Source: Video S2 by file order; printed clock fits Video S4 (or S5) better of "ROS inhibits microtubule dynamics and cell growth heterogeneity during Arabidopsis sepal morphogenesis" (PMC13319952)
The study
The authors ask how reactive oxygen species affect microtubules and cell growth in developing Arabidopsis thaliana sepals. They compare wild type with ftsh4-5, a null mutant for a mitochondrial protease, already known to have elevated reactive oxygen species and sepals of variable size and shape.

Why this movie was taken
To watch cortical microtubules directly in living, untreated sepal epidermal cells. Greyscale is most likely GFP-MBD, a microtubule-binding marker, shown as registered maximum projections of confocal stacks. Top row: wild type; bottom row: ftsh4-5 (both labelled). Each row has four fields, presumably replicates or different regions; the paper does not say which. The printed clock runs from 00:00:00 to 00:03:10, consistent with one stack about every 10 s; Video S2 is instead described as 5 min intervals. Stage is probably floral stage 5 (Video S2 or S4), but stage 7 (S5) is not excluded. Scale bar 4 µm.

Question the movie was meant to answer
How do individual cortical microtubules behave over time in each genotype, and do the genotypes differ?

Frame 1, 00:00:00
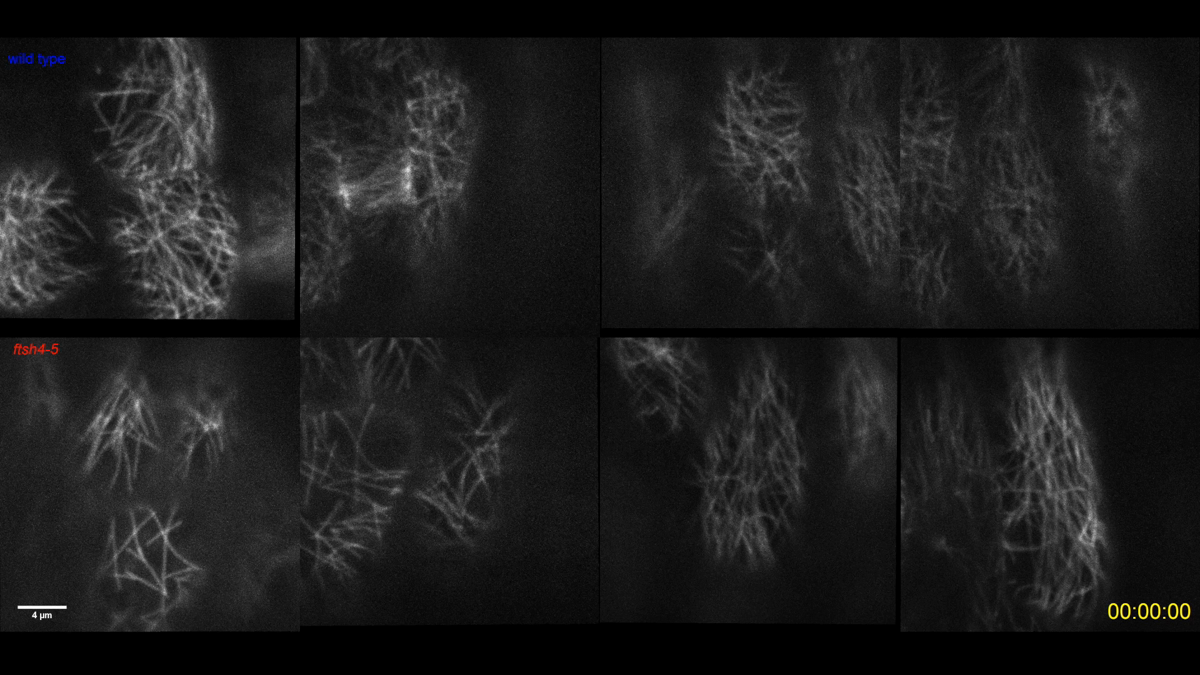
These are epidermal cells of a young Arabidopsis sepal, each with an array of microtubules lying under its plasma membrane. In other plant cells, cortical microtubules nucleate mostly from existing ones, grow and shrink at their plus ends, and are bundled where they meet at shallow angles or severed by katanin at crossovers. The array guides cellulose synthase, so its order biases the direction in which the wall yields. The ftsh4-5 cells lack a mitochondrial protease and are known to have raised reactive oxygen species; the movie asks whether their microtubules turn over or reorganise differently.

At the start, the most clearly resolved wild-type cells hold dense, criss-crossing networks with many crossovers and no single dominant direction, though a neighbour in the third field is more aligned along its length. In one wild-type field, a band of filaments between two bright edges could be a division-related array or cortex seen edge-on. The ftsh4-5 cells vary: two fields have sparse, straight, separately visible microtubules, while the other two have dense arrays running mostly along the cell's long axis. Brighter strands are probably bundles. Differences in cell stage or in how much curved cortex was captured could contribute, and one frame says nothing yet about dynamics.

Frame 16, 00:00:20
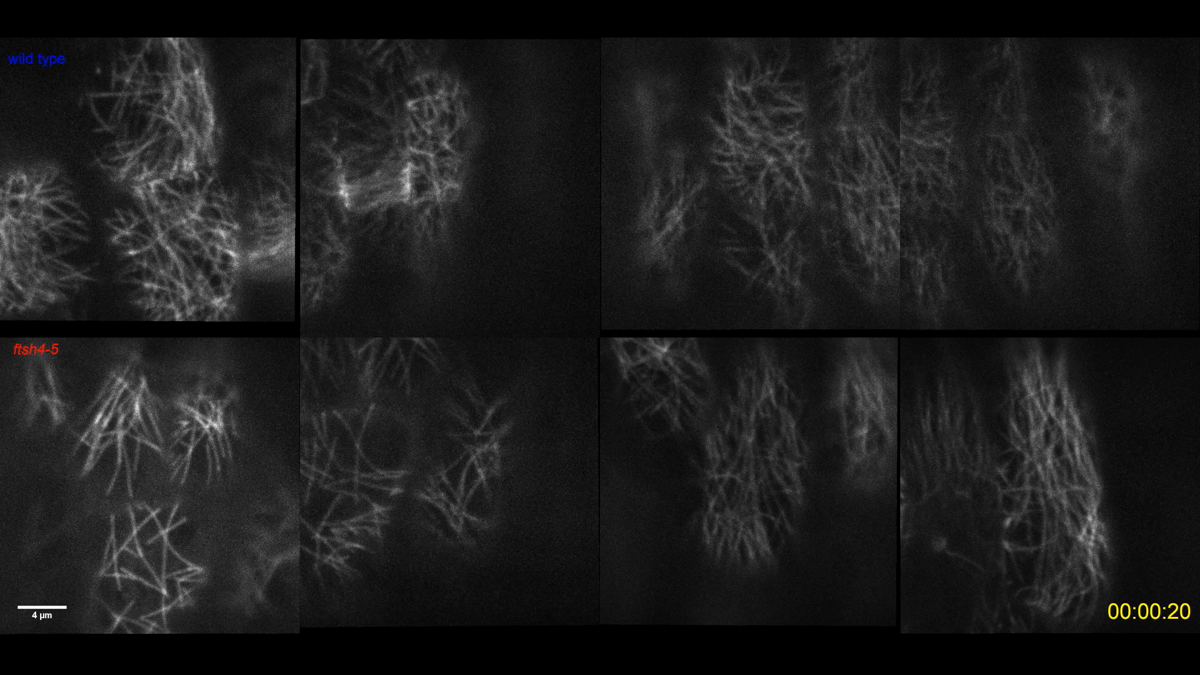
Over these 20 s the cortical arrays keep their overall architecture while some filaments change locally. In the sparse ftsh4-5 cells, the same straight microtubules and crossovers can still be recognised, including the open triangular lattice in the lower cell of the first field. The long-axis arrays in the other two fields also persist. In the dense wild-type network, finer strands and free ends at the cell margin differ by the second time point, as turnover would produce. In Arabidopsis cotyledon epidermis plus ends grow at about 7 µm per minute and shrink at about 19 µm per minute (PMC5443160), so an end could advance about 2.5 µm or lose about 6 µm here. Short strands could therefore be replaced unseen between the two time points, whereas struts that still match have probably not been shrinking freely.

The largest apparent gains are not convincing assembly: whole neighbouring cells sharpen together in the first ftsh4-5 field and in the first and third wild-type fields, while one in the fourth wild-type field blurs, which suggests a shift in captured depth. The wild-type band with bright edges also persists, without resolving its identity. No genotype difference in dynamics is evident yet.

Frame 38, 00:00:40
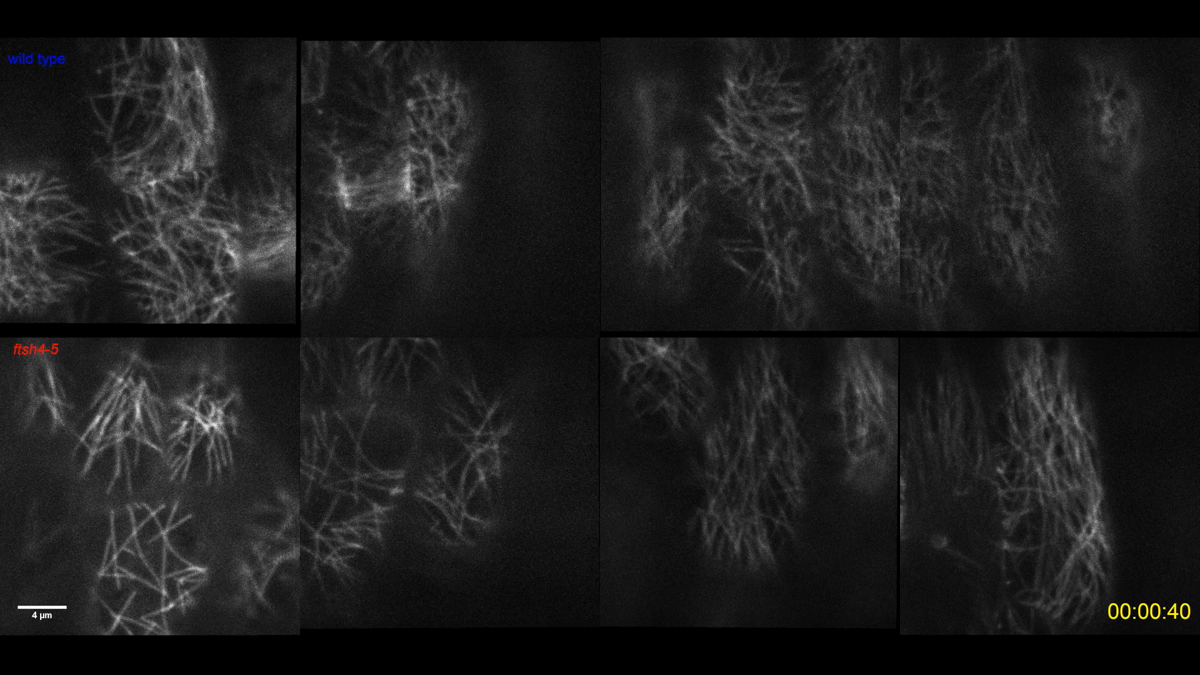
Individual microtubules are being replaced or lengthened inside arrays that keep their overall form. In the large central wild-type cell of the first field, the outline and density persist, but many fine strands and crossovers no longer match those of 20 s earlier. Growth, shrinkage and perhaps severing could all contribute, but no single wild-type end can be followed clearly enough to say which.

In the first ftsh4-5 field, most of the long struts of the open lattice remain recognisable, so these microtubules or bundles last at least 40 s. Two free ends there can be followed: a short strut beside the longest crossing lengthens by about 0.6 µm, and another strut advances from the cell's lower margin by a similar amount. That is slower than the plus-end growth cited earlier, and new cortex entering the captured depth could add to it. This does not yet show greater stability in the mutant, because its sparse filaments are simply easier to match than crowded wild-type ones. In the fourth ftsh4-5 field, a bright knot of crossing strands at the outer edge of the long cell was present from the start; an oblique strand running from it toward the cell's lower end now stands out, possibly through bundling or newly overlapping filaments.

The more aligned wild-type neighbour in the third field now looks more mesh-like, with hazy patches; a shift in captured depth is as likely as reorientation.

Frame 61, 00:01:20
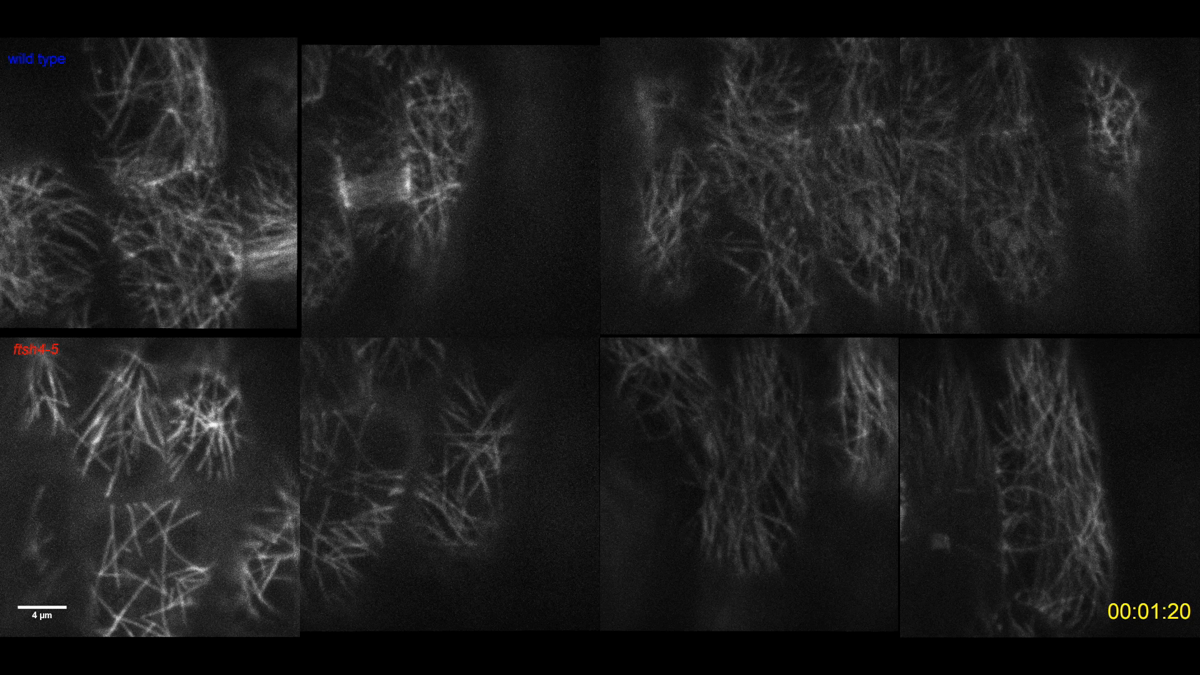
The arrays keep their cell-scale form through 80 s while filaments inside them continue to change. In the first ftsh4-5 field, the long struts of the fan-shaped and open-lattice cells mostly hold their positions and angles. Within that lasting scaffold the two free ends keep advancing: the short strut gains another 0.6 µm, and the strut from the lower margin gains about 1.5 µm, while the longest upright strut stays the same length. Growth of single microtubules fits this, although a sloping cortex coming into the captured depth could also lengthen them. The dense central wild-type cell still has a criss-cross network, but its strands are hard to match, so a difference in turnover remains unproven.

In the fourth ftsh4-5 field, the long cell dims by about a fifth as a whole, but the crossing strands at its outer edge are still there and keep their brightness relative to the rest of the array. The knot has therefore lasted 80 s, and the dimming probably comes from bleaching or a depth shift rather than local disassembly.

A transverse line with bright points appears between stacked wild-type cells, probably cortex along their shared end wall coming into the captured depth. It is the same wall in the third and fourth fields, which show the same cells over about half their width and so are not independent replicates. A neighbour in the fourth field also sharpens from haze to a clear mesh, as a depth shift would produce.

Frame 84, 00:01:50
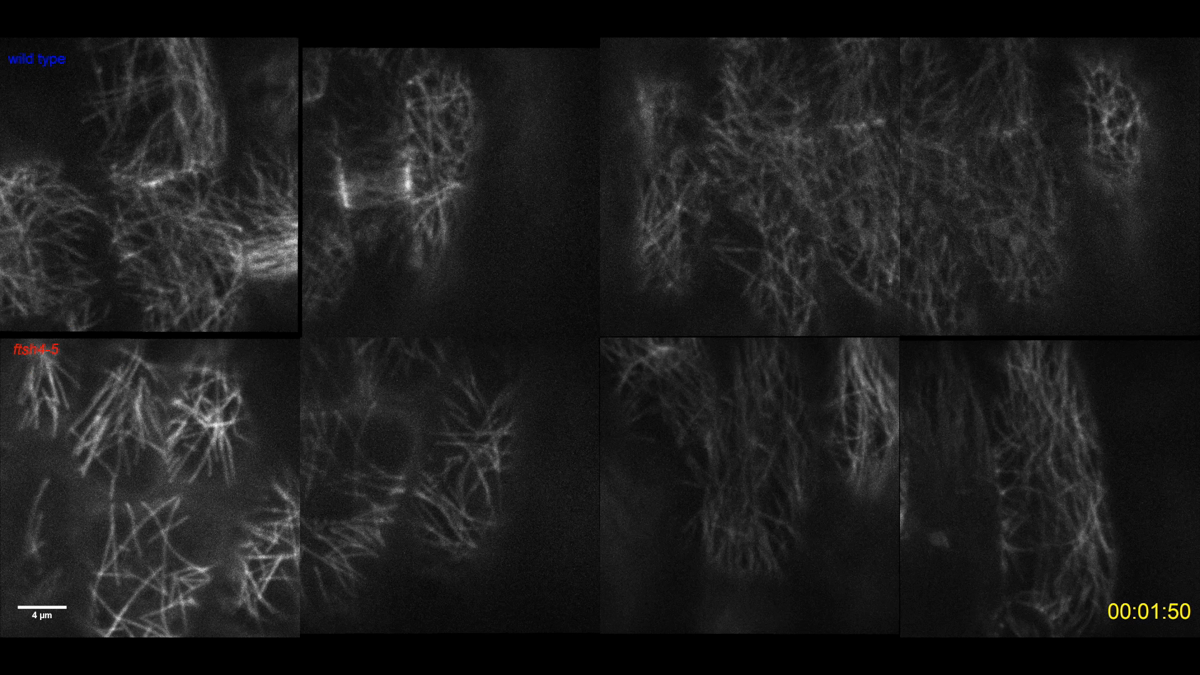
A mutant filament now shortens, so the sparse ftsh4-5 lattice is turning over rather than frozen. In the first ftsh4-5 field, the short strut whose end had been advancing loses about 1.2 µm between 00:01:20 and 00:01:40, while long struts beside it keep their positions. An end that advances and then retreats is what dynamic instability would produce, and a steady depth shift alone would not. The strut from the lower margin keeps advancing and now crosses the lattice, so the array gains a crossing while its scaffold persists. The fan-shaped cell keeps its splayed strands and its star-shaped neighbour keeps a bright convergence point, probably where several microtubules overlap.

The dense central wild-type cell remains criss-crossed, and the parallel bundle beside it persists. In the second wild-type field, the strands between the two bright edges continue to dim slightly while the edges stay strong. Filament loss or a deeper view could explain this. Stable edges do not separate a preprophase band from cortex along two side walls, because such bands can last over an hour in tobacco cells (PMC5443160).

The long-axis ftsh4-5 arrays show no net reorientation. No genotype difference in turnover can be claimed.

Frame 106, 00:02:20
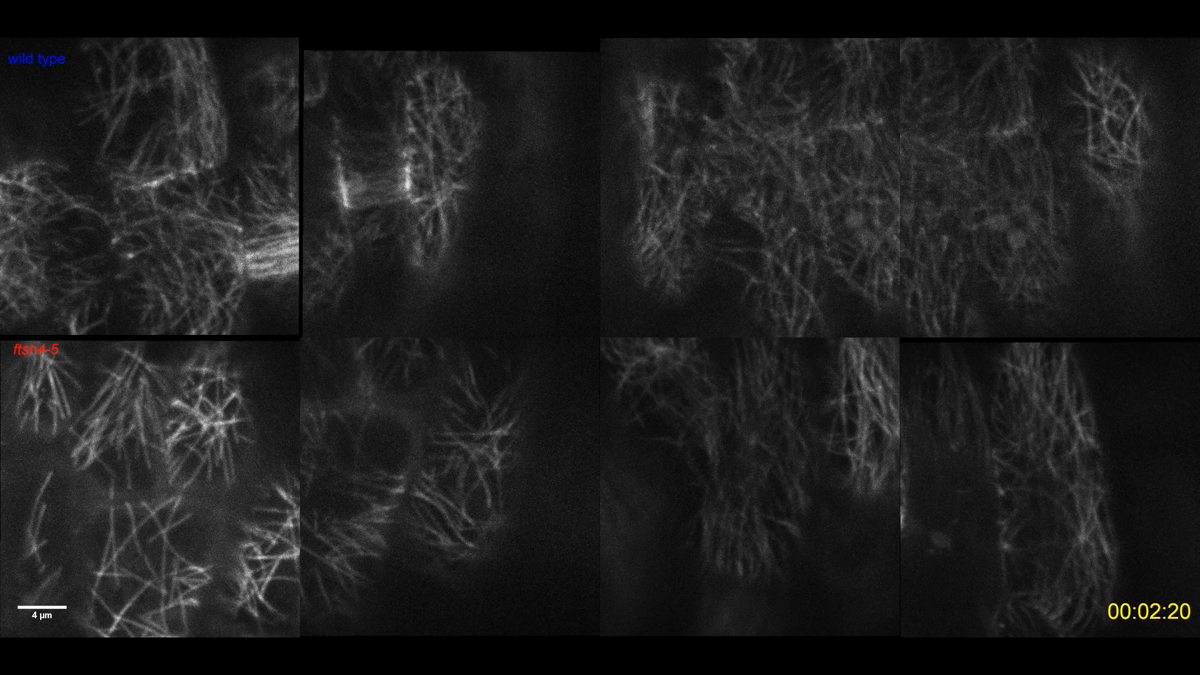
The wild-type cell beside the dense central one is losing the microtubules across its middle. In the first field, a family of parallel arcs spanned this cell at 00:01:50; the inner arcs fade, leaving the outermost one isolated and so more conspicuous by 00:02:10. Its far end creeps forward by no more than about 0.5 µm, and by 00:02:20 the arc is dimming as a straighter strand crosses it. Shrinkage of the inner arcs would fit, but a domed cell whose outer cortex leaves the captured depth would also empty from its middle.

In the first ftsh4-5 field, the fan persists and the open lattice keeps several long struts. The short strut that had shortened lengthens again by a few tenths of a µm, so the same end seems to switch more than once. The star-shaped neighbour changes most: its convergence point dims more than the lattice struts do, and open spaces appear among its strands. Neither genotype reorients its arrays as a whole.

Two rounded, hazy bodies about 1.7 µm across become clearer among the microtubules of the wild-type cell shared by the third and fourth fields. They are probably organelles such as plastids below the cortex, so thinning there need not mean depolymerisation. The genotypes still cannot be ranked by turnover.

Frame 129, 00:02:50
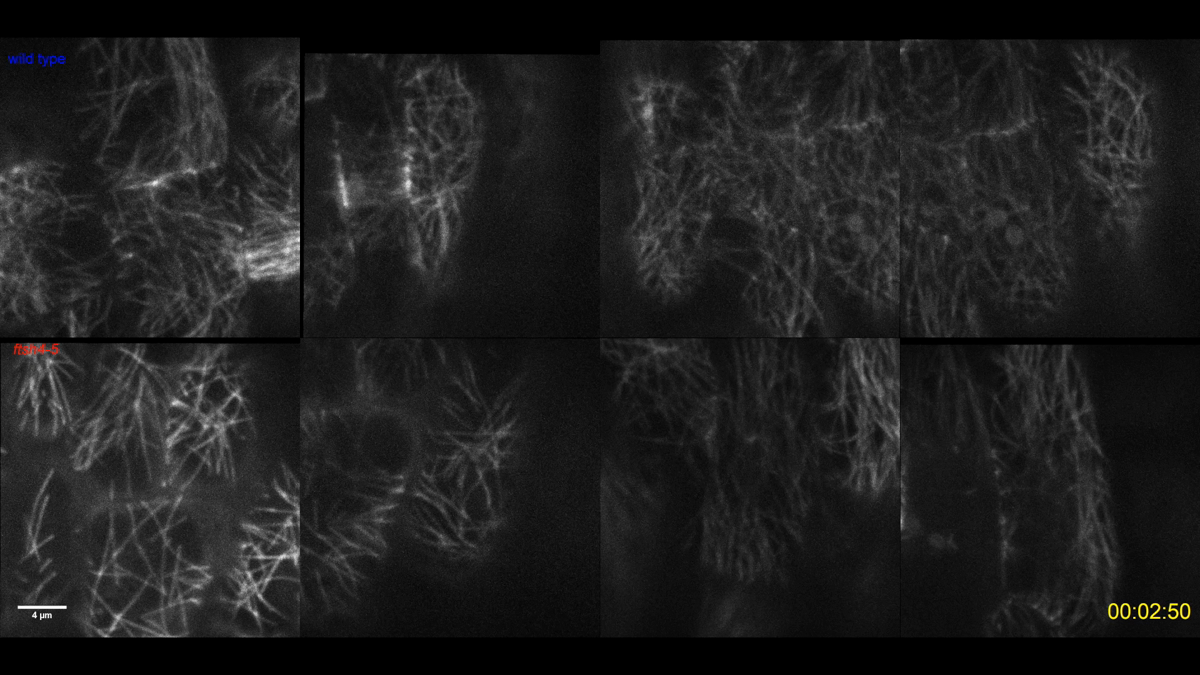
The last strands across the emptied wild-type cell disappear. Beside the dense central cell in the first field, the curved strand and the straighter one crossing it fade together after 00:02:30, leaving faint traces by 00:02:50. Shrinkage or severing would fit, but this cell may simply be sampled deeper.

Depth clearly matters elsewhere. The long ftsh4-5 cell in the fourth field, thinning for some time, now has almost no central mesh while filaments along both sides remain, as expected if the outer cortex leaves the captured volume. In the second ftsh4-5 field, a rounded, marker-poor body with a hazy rim, probably a nucleus or vacuole, stays in view beneath the filaments. Conversely, the bright cell in the fourth wild-type field shows more mesh along its margins. In the corner of the first ftsh4-5 field, a few isolated curved strands brighten together while several of their ends creep outward, as a sloping cortex rising into view would do.

In the same field, the fan and many lattice struts persist, the short strut shortens again, and the star opens further into a mesh with a clear gap. These mutant arrays therefore turn over without reorienting, and no genotype difference is established.

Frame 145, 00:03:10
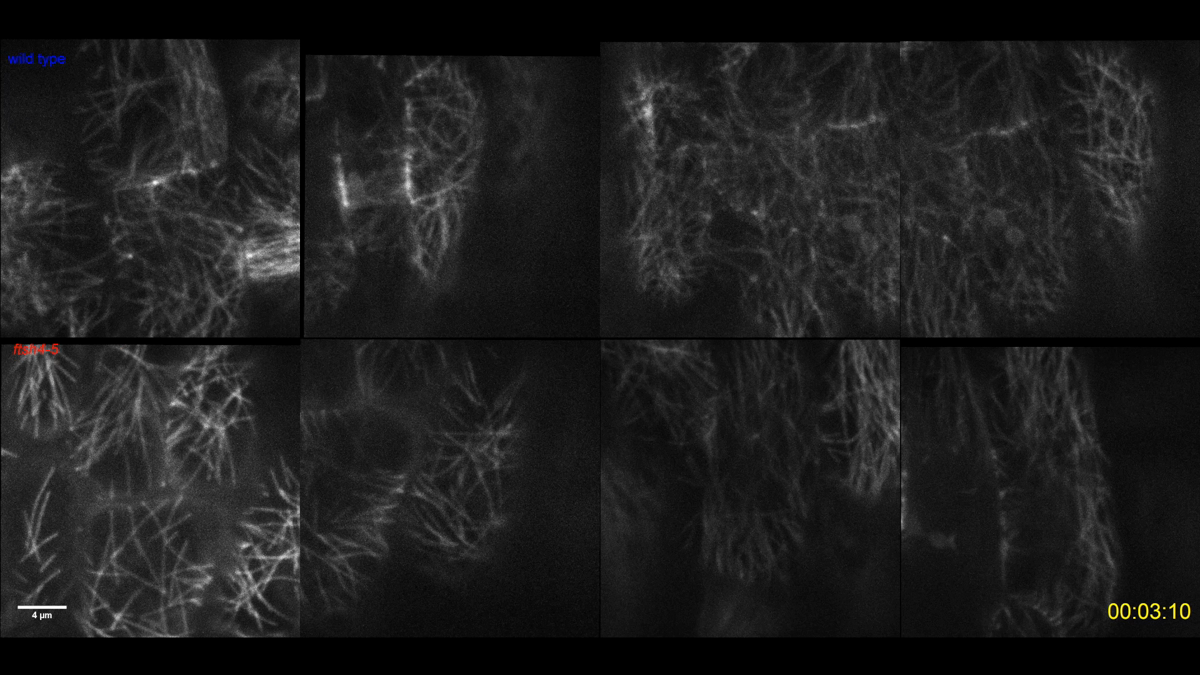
The cortical arrays end the series as they began, turning over filament by filament without whole-cell reorientation. In the first wild-type field, thin, nearly straight strands reach into the emptied middle of the cell beside the dense central one by 00:03:00 and remain at 00:03:10. Regrowth there is possible, but a small depth change could also reveal existing filaments. In the central cell, a strand running from the bright junction toward the parallel bundle persists, while a star-like crossing below it is clearest in the last two time points, so its lifetime is unknown.

In the first ftsh4-5 field, the fan persists and its star-shaped neighbour remains an open mesh rather than a single convergence point. Several open-lattice struts present at the start are still in place after 190 s, although fainter, while the short strut lengthens once more and a newer strand crosses the lattice. The scaffold is thus long-lived and the filaments that change are interspersed within it, so mutant microtubules are not globally immobilised.

Over 190 s, both genotypes show lasting scaffolds with changing strands. Differences in density, cell region and sampled depth leave relative turnover unresolved.

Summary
Cortical microtubules under the epidermal plasma membrane form networks whose filaments can be replaced while the cell-scale layout lasts. In other plant cells this layout guides cellulose synthase and so biases wall yielding; wall growth is not measured here.

At 00:00:00 the clearest wild-type cells hold dense criss-cross networks. The ftsh4-5 fields range from sparse, separately visible microtubules to dense arrays along the long axis. By 00:00:40 many fine wild-type strands no longer match, while long ftsh4-5 lattice struts do, several of them to 00:03:10. Inside that lattice one short strut lengthens by about 1.6 µm until 00:01:20, loses about 1.2 µm in 20 s, and later lengthens and shortens again. Around 00:02:20 a wild-type cell in the first field loses its parallel arcs, and its middle is nearly empty by 00:02:50. No array clearly reorients by 00:03:10.

Extra cells sharpen at the field margins, end walls emerge and some cell centres empty in both genotypes. The sampled volume therefore probably shifts deeper relative to the tissue, which can mimic both assembly and loss.

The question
The movie answers partly how microtubules behave, and does not answer whether the genotypes differ. Both change local strands within lasting arrays, and the reversing strut shows that mutant microtubules are not globally frozen. Over 80 s the pattern inside single cells correlates with itself at 0.45–0.69 in wild type and 0.59–0.77 in ftsh4-5. The highest mutant values come from sparse cells that are easy to match, and dense mutant cells (about 0.6) fall within the wild-type range.

The fields are also not independent. The third and fourth wild-type fields share about half their area, the third and fourth ftsh4-5 fields share the same long cell, and the first two wild-type fields very probably share an edge. Late views of one field match early views of the next best, so they were probably recorded in sequence. The sparse look is not a mutant trait on this evidence, because the third and fourth ftsh4-5 fields are dense. Growth, shrinkage, pausing and severing rates need many tracked ends at matched depth and stage.

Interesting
1. A switching end. The short ftsh4-5 strut lengthens at about 1.2 µm per minute and shortens at about 3.6 µm per minute, slower than wild-type cotyledon plus ends (about 7 and 19; PMC5443160). It is one end, partly affected by depth. A plus-end marker such as EB1 at faster sampling in both genotypes would show whether mutant ends are slow.

2. Possible preprophase band. In the second wild-type field, two bright edges about 5 µm apart, each 2–3 µm long, persist while the strands between them dim. The tight parallel bundle in the first field is very probably the same structure. A ring sampled progressively deeper could look like this, as could two side walls; dotted walls outline most cells in the study's 5 min series in both genotypes. Confidence is low. Full stacks with a nuclear marker, followed into mitosis, would decide.

3. Fan and star arrays. In the first ftsh4-5 field, the fan keeps its splayed strands, but the star loses its bright convergence point after 00:01:50 and opens into a mesh. Domed cell geometry viewed progressively deeper, local nucleation or the mutation could cause this; geometry seems likeliest, with low confidence. Curvature-corrected projections of stage-matched cells in both genotypes would separate these.

